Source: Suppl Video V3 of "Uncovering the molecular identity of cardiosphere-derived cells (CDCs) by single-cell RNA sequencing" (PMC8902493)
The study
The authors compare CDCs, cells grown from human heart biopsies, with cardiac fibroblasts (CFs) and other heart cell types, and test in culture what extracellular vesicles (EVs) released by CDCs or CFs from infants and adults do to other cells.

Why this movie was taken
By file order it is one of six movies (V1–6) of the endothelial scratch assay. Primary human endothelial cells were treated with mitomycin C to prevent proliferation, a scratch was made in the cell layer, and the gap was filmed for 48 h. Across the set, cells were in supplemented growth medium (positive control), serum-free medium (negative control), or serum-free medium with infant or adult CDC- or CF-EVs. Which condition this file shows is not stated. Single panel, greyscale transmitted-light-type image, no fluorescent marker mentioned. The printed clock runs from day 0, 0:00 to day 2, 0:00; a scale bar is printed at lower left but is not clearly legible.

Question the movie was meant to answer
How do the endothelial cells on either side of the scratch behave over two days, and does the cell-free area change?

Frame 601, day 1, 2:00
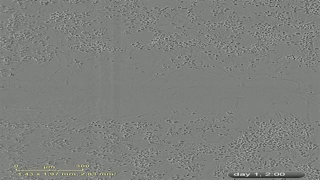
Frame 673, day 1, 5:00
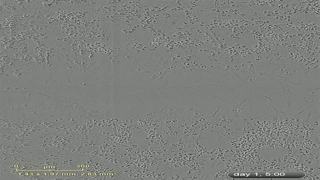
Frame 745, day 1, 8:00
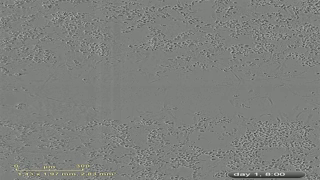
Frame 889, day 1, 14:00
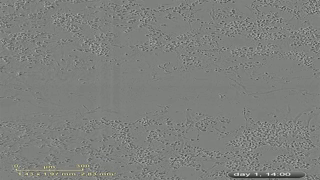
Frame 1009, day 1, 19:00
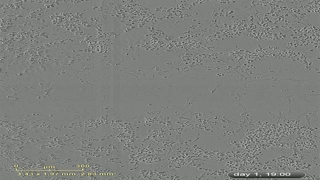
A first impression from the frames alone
The endothelial banks open new holes inside packed regions, resembling active dewetting rather than failed closure alone. Seen: the dense lower patch is nearly continuous late on day 0. A bare pocket then clears at its rear by day 1, 3:00-5:00 and stays open. From about day 1, 15:00-17:00 a second pocket opens inside its packed body, leaving a ring-like patch, while upper-bank bands become denser and better separated. Established knowledge: cell sheets can dewet when actomyosin contractility exceeds adhesion to the substrate. Inference: the layer first spreads, then ruptures at internal points. A scratch score would miss this, because the sheet loses cover far from the wound. Caveat: part of the first pocket lies near a space already bare at time zero, so the second pocket is the stronger case. Very flat cells could still floor either one.

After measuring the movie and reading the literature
Endothelial sheet slowly opens holes behind the wound
In one filmed well of human endothelial cells given infant CDC vesicles without serum, the patchy layer beside the scratch opened more interior pockets (16) than it closed (7) over two days, with weak movement of cells away from the opening spots; whether contraction (dewetting) drives this is untested.

What cannot be settled comes first. Dewetting needs a force, junction or inhibitor readout, which this movie cannot give. The test I could run for a piled-up rim came out against it: dots in the ring around three pockets did not increase.

The well is human endothelial cells given infant CDC vesicles in serum-free medium. The layer was patchy at the start, evened out as cells spread, then became uneven again. Between 9 and 48 h, 16 covered places became bare pockets and 7 bare ones filled; bank hole area about doubled.

The first pocket is real: filled at 4-16 h, as empty as the scratch by 29-30 h, with a cell-free radius beyond chance voids. It partly reopens a space bare at time zero. The second, which the first reader preferred, is visible and persistent but no larger than chance. The best new pocket is in the upper bank, covered at the start and empty by 42 h. The late clustering of that bank resembles its 2 h state, so it is a return, not a first appearance.

Do cells move out? Around all 16 opening pockets, flow was weakly outward: 10 of 16 above the random median, 4 above the 95th percentile, p = 0.018 uncorrected. Closing pockets were inward on average. This favours rearrangement, but 6 of 16 show no outward excess, and the upper pocket changes sign with the time window. A fast tear is unlikely, since a synthetic 1 px/h opening would have been read. The total dot count is level from 12 to 48 h, but local counts fall near the upper pocket and at a control spot, so some loss or flattening remains possible.

Other wells weaken the general claim. Only this movie shows a clear net opening. The negative control opened 12 and closed 11; it and the infant CF-vesicle well regain holes after 28 h, but only to their 9 h level. The positive control rises slightly from a low base. With one well per condition, no treatment effect can be claimed.

The paper outlines and plots only the scratch gap, in Fig. 5 and Fig. S14, and its text does not mention interior pockets. Holes followed by dewetting are known in smooth muscle sheets. What is left is a modest endothelial case, seen in one well, with its cause untested. That a gap score would miss it is inference from the methods.

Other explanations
1. Active dewetting (contractility over adhesion, rupture, rim retraction): about 17%. For: interior opening, weak outward flow. Tests it needs: force, junction or inhibitor readout - cannot be run; rim accumulation - came out against it at 3 of 3 pockets measured; fast rupture - came out against it, named-pocket flow 0.14 (pocket 1, 22-28 h) and 0.11, -0.001 px/h (pocket 2), not above random sites, where a synthetic 1 px/h opening reads 0.7-0.9 at these windows (0.57 at the lowest) and 0.5 px/h reads 0.16-0.43 at these two sites. Slow retraction of a few um/h is not excluded. The upper pocket gave high outward flow in two fixed windows (0.38 at 20-27 h and 0.26 at 36-42 h, above all 40 random sites) but not at 30-38 h (0.05), and was inward (-0.08, 18th percentile) at its computed opening time of 31 h, so it is inconsistent.
2. Flattening in place, floor still covered: about 10%. Against for pocket 1: core texture 0.5-1.2 at 29-42 h, at the open-gap median (1.4-1.5), below the PosCtr flat sheet (3.6-4.7); it rises to 4.6 and 2.9 at 45-48 h. Pocket 2 (3.9-7.4) overlaps the flat sheet, so open there.
3. Death or detachment: about 10%. Field dot count level but local falls of 12-38% including at a control spot keep it open.
4. Focus, contrast or compression: about 3%. Neighbouring patch body keeps texture 17-20 while pocket 1 falls to 2.

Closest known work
PMC10008632 (passages opened), the nearest: smooth muscle cell sheets spontaneously form holes near density fluctuations through contractility, then dewet; cites Douezan and Brochard-Wyart, 'Dewetting of cellular monolayers'. Same: interior holes in a cultured vascular-cell layer. Differs: smooth muscle, fast tearing (peak about 150 um/h), 3D clusters; here slow, no cluster tear-off. Left as new: only that a patchy, starved endothelial scratch layer opens pockets slowly, in one well.
PMC13469578 (passages opened): simulated spontaneous hole formation in epithelial monolayers by topological-defect stress. Same: persistent holes without a wound. Differs: confluent epithelial model.
PMC11525174 (title and abstract only): rupture of epithelial monolayers under stretch.
The original dewetting and active-wetting papers were not found in the searchable set, so novelty is not tested against them.

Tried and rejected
Frame repetition and drift as artefacts. Reopening of start-bare areas as the whole story: 11% of new-hole pixels were bare at 0 h, 8% for the bank. Pocket 2 as a significant void: rejected, while the same measure finds pocket 1. 'No rim flow', from two pockets in my first report, is withdrawn as too wide: over 16 pockets the flow is weakly outward. 'No fall in cell number' is narrowed to the field total, since local counts fall. 'Repeats in NegCtr' is narrowed: 12 opened, 11 closed. Fixed-threshold hole area in PosCtr is unusable because its cells are faint.

